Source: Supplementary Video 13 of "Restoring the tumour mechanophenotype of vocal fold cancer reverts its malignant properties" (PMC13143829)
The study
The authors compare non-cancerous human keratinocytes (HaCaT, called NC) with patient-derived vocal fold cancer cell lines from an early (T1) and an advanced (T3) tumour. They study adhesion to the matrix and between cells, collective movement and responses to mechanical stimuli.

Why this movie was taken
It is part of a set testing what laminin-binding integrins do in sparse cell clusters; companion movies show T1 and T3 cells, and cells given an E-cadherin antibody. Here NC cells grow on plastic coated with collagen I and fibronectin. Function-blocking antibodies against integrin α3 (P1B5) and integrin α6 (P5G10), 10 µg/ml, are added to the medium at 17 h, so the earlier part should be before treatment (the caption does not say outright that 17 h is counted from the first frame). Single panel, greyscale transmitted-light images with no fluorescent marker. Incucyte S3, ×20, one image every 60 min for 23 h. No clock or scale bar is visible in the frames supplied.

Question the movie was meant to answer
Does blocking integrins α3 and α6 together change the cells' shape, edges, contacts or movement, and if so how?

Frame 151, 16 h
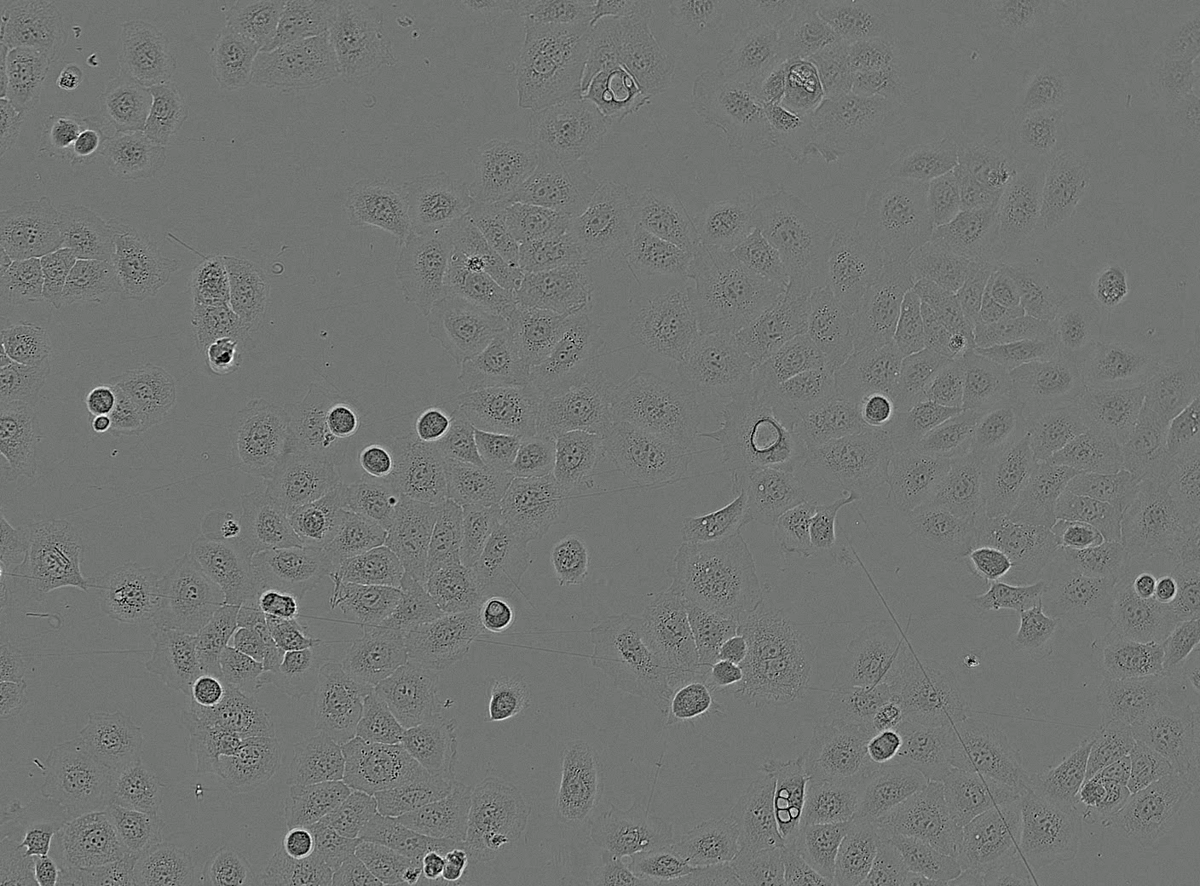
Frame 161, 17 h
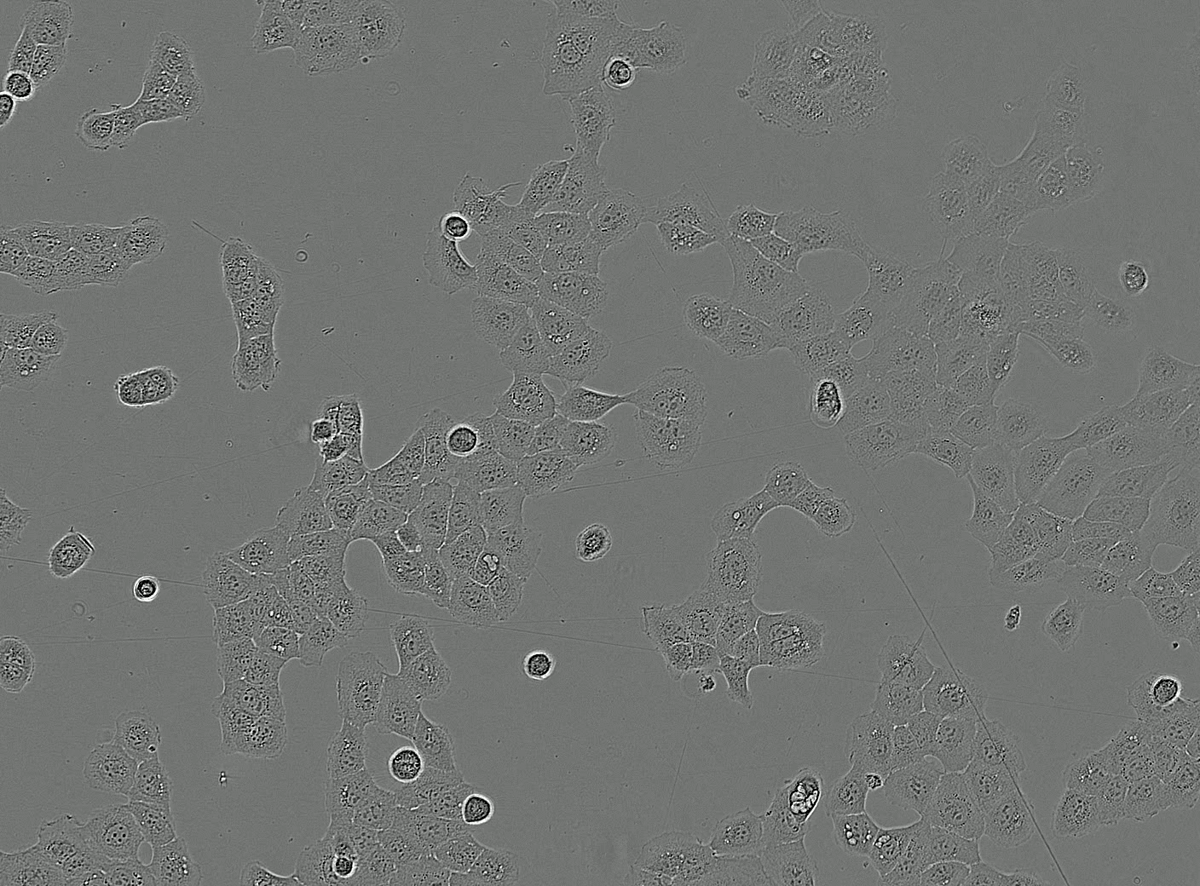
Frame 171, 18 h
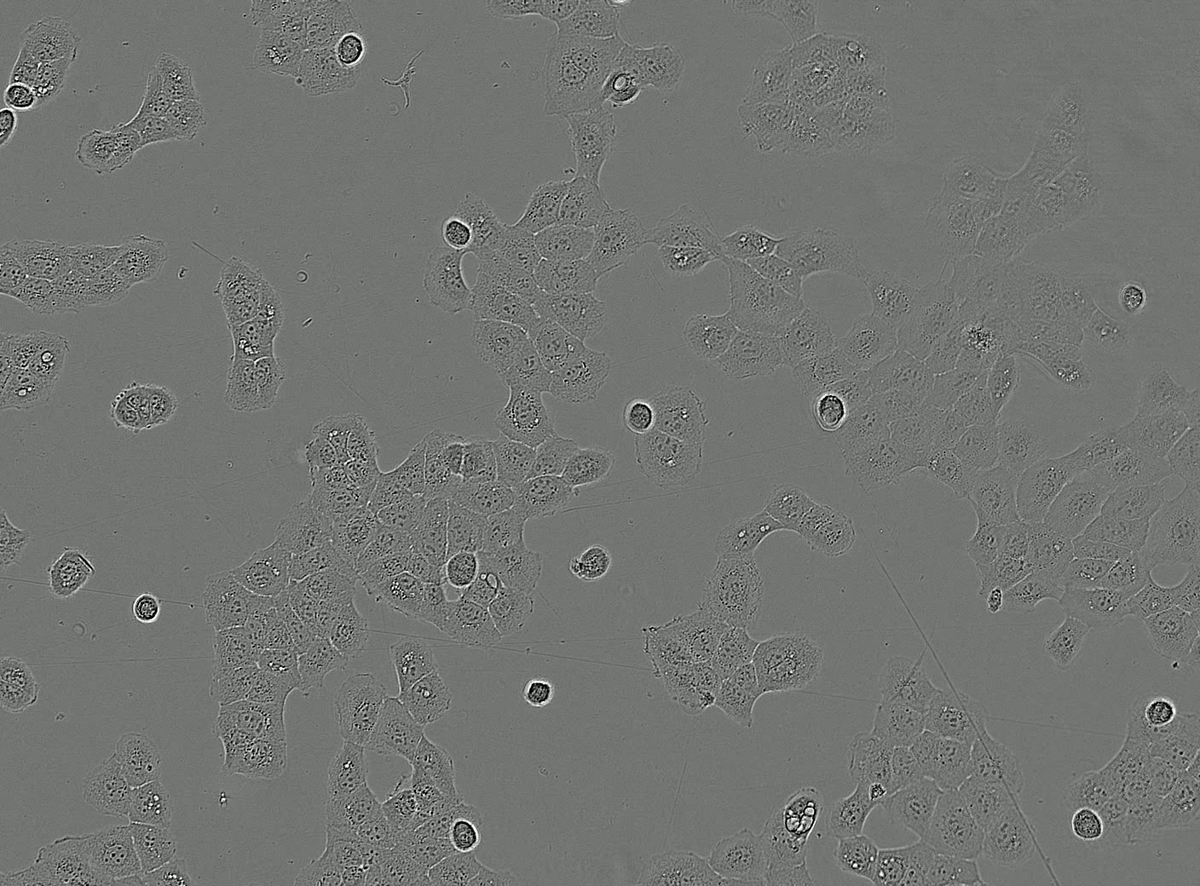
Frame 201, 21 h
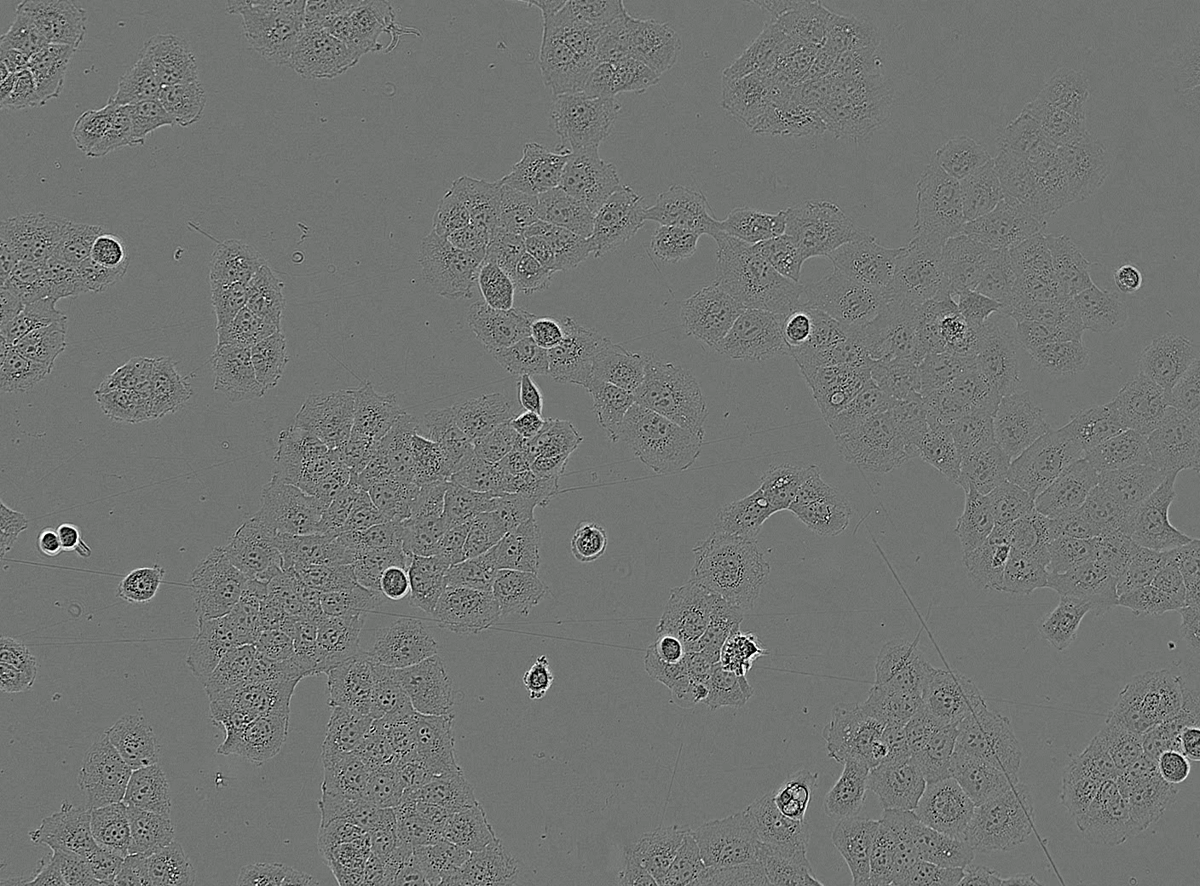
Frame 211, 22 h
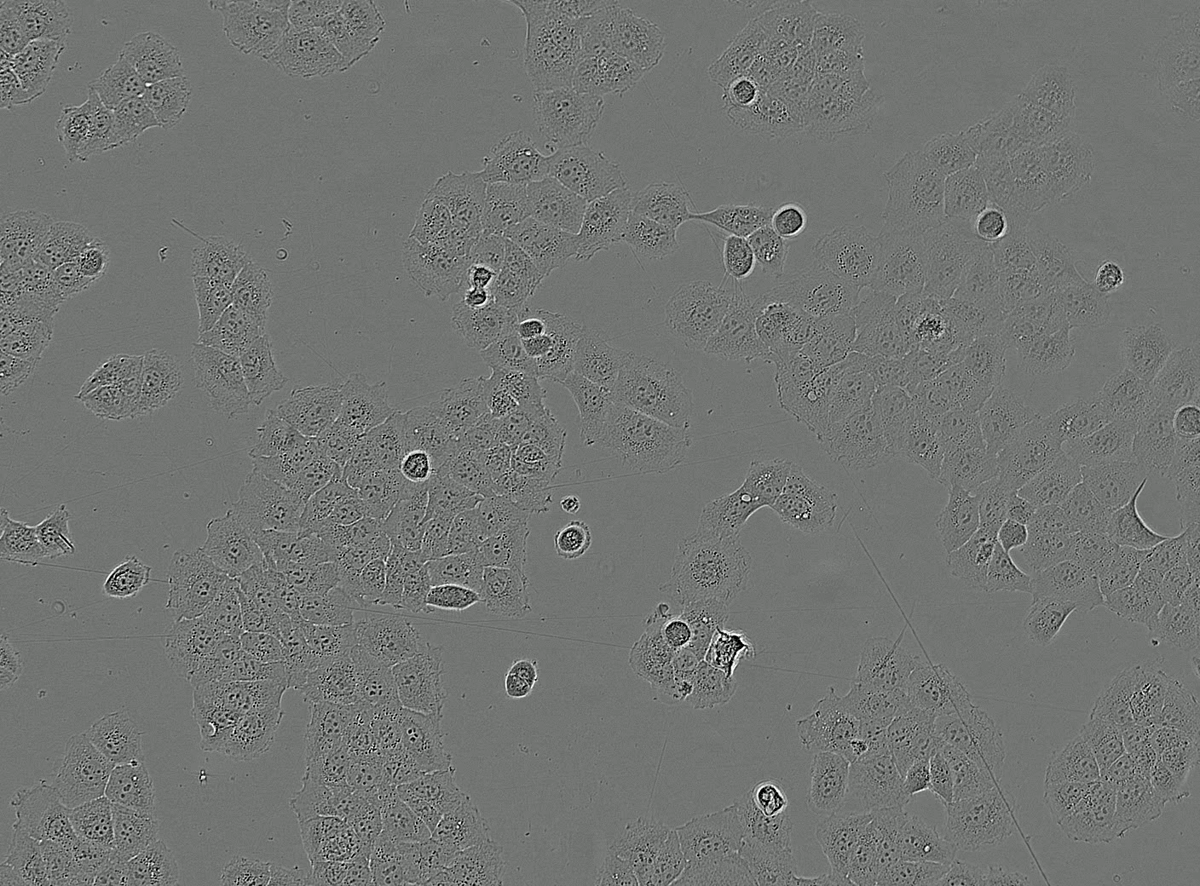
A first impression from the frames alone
One-step collapse into joined islands, then hours of re-spreading: transient contraction or junction strengthening competes with loss of laminin grip. Seen: between 16 and 17 h loosely touching discs with wide lamellae become compact islands with smooth concave arcs and many sharp, continuous cell borders. Retraction then stops, and ragged lamellae return by 20-23 h. Fixed marks (a faint scratch and a tiny ring on the plastic) persist with only a small offset, so the field is the same. Inference: a sustained integrin block should give a lasting deficit, whereas this response is a pulse. Besides compensation by collagen and fibronectin receptors, it could be Rho-driven contraction from fresh serum, a calcium-like boost to cadherin junctions, clustering or uptake of antibody-bound integrin, or cooling. Isolated cells also lose spread, so junction strengthening alone is insufficient. The companion NC cells with E-cadherin antibody staying broad is also what a junction-driven compaction would predict.

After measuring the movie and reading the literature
Blocked cells re-spread but still barely move
When antibodies block two laminin-gripping receptors, these skin cells pull in their edges by the next hourly image and then spread out again over about six hours, yet they keep moving about three times more slowly, so only part of the response is a passing pulse.

What is missing comes first: there is no sparse IgG control, one field per condition, and no area per cell.

Sparse HaCaT cells were filmed before and after antibodies against integrins α3 and α6 were added at 17 h. The first reader saw a one-step collapse into joined islands, then re-spreading, and proposed a pulse of contraction or junction strengthening.

The observation stands. Plastic scratches align across the step, so it is the same field. 35 of 60 edge tiles lost cover and 7 gained. A strict threshold weakens this (27 down, 20 up) because contrast rises at the step, but lamellae visibly vanish and free edges turn concave. Afterwards 5 of 6 boxes grew by at least 20%. Tiles also grew in 49 of 57, but so they do in untreated and E-cadherin-antibody cells; the stronger evidence is a small cluster seen to widen.

Movement behaves differently. Hourly displacement was 7.6 µm before, and 2.3, 2.3 and 2.6 µm in successive two-hour windows after, in both halves of the field and in crowded and open patches. Without a match cut-off it creeps from 2.6 to 3.7, so slight recovery is possible. Still, one part of the response fades and another lasts to the end of the film, which weakens the pulse argument.

All four sparse movies share the same jump at the step, so they shared the handling. NC cells with E-cadherin antibody did not compact (3 of 60 tiles down) or slow overall, though their open-area patches slowed a little. T1 and T3 given α3+α6 antibody both retracted; T3 partly regained area and motion, T1 did not regain area. Re-spreading without motion was thus seen in 1 of 3 such movies. Handling alone is unlikely, but a contraction needing E-cadherin is not excluded. Junction strengthening alone fails, as both boxed single cells shrank.

The best explanation is ordinary: lost grip on self-deposited laminin, then spreading through receptors left free while movement still needs α3/α6. That cause is inferred. The antibody pair is known to cut attachment to deposited laminin-332 to about a quarter.

The source paper states the retraction and slowing and plots lasting slowing in monolayers. I found no mention of re-spreading. That residue is modest. IgG, single antibodies and a re-dose, with labelled nuclei and minute-scale imaging, would decide.

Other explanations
1. Rho-type contraction pulse from serum, cooling or medium change, unrelated to integrins (about 8%). For: one-step onset, later spreading. Against: E-cadherin-antibody NC cells went through the same plate-wide step without compaction (3 of 60 tiles down); a pulse would not leave motion at a third after six hours. Not excluded: a handling contraction that needs E-cadherin, since that control blocks it. Test needed (IgG) cannot be run here.
2. Junction strengthening as the driver (about 12%; plausible contributor). For: sharp continuous borders; broad cells with E-cadherin blocked; tight islands could also restrain motion. Against: 2 of 2 boxed single cells also lost area (1794→1098, 2699→1727 µm²); open patches slow as much as crowded ones.
3. Antibody uptake or exhaustion ending the block (about 8%). For: area recovers; T3 motion partly recovers (12.9 → 6.2, 7.3, 8.9 µm); NC motion without a match cut-off creeps up. Against: NC motion is still about a third of before.
4. Apparent re-spreading is mainly division and ordinary growth (about 7%). For: untreated and E-cadherin-antibody cells gain edge tiles too. Against: a small cluster and single cells widen.
5. Artefact of focus, contrast or a longer gap at the step: unlikely as whole cause; a gap over 1 h is not excluded.

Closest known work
Nearest: PMC13143829 (source, opened): same retraction and slowing. Left as new: re-spreading of edges, and that it happens while motion stays low.
PMC3341393 (opened at passages): keratinocytes with P1B5 and GoH3; attachment to purified laminin-332 abolished, to deposited matrix about 25%; the abstract and results say laminin-332 deposition is not inhibited by these antibodies. An attachment assay on suspended cells, not addition to spread cells over time.
PMC8784505 (opened at passages): depleting α3β1 slows MDCK collective migration; chronic depletion, no recovery of spread.
PMC8220754 (opened at passages): α2β1, but not α3β1, at keratinocyte contacts and supporting junctions; bears on the junction rival only.
From memory, not tested: 1990s studies of α3-null keratinocytes and P1B5 in intercellular adhesion; my searches did not surface them.

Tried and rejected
Contrast-threshold coverage alone: the collapse nearly disappears at the strict cut-off. Edge tiles for re-spreading: positive, but also positive in untreated and E-cadherin-antibody cells, so not specific. Connected-component tracking failed when groups merged. Speed in the NC IgG (MOESM21, Video 19) and NC α3α6 (MOESM24, Video 22) monolayers: 10-min displacements were near one pixel, so no conclusion; an earlier draft of mine wrongly left the cell type of the second file in doubt. Whole-image shifts were replaced by background-only registration.
My earlier statement that recovery is confined to the left is withdrawn: tiles gain on both sides, and one right-centre box is the exception.

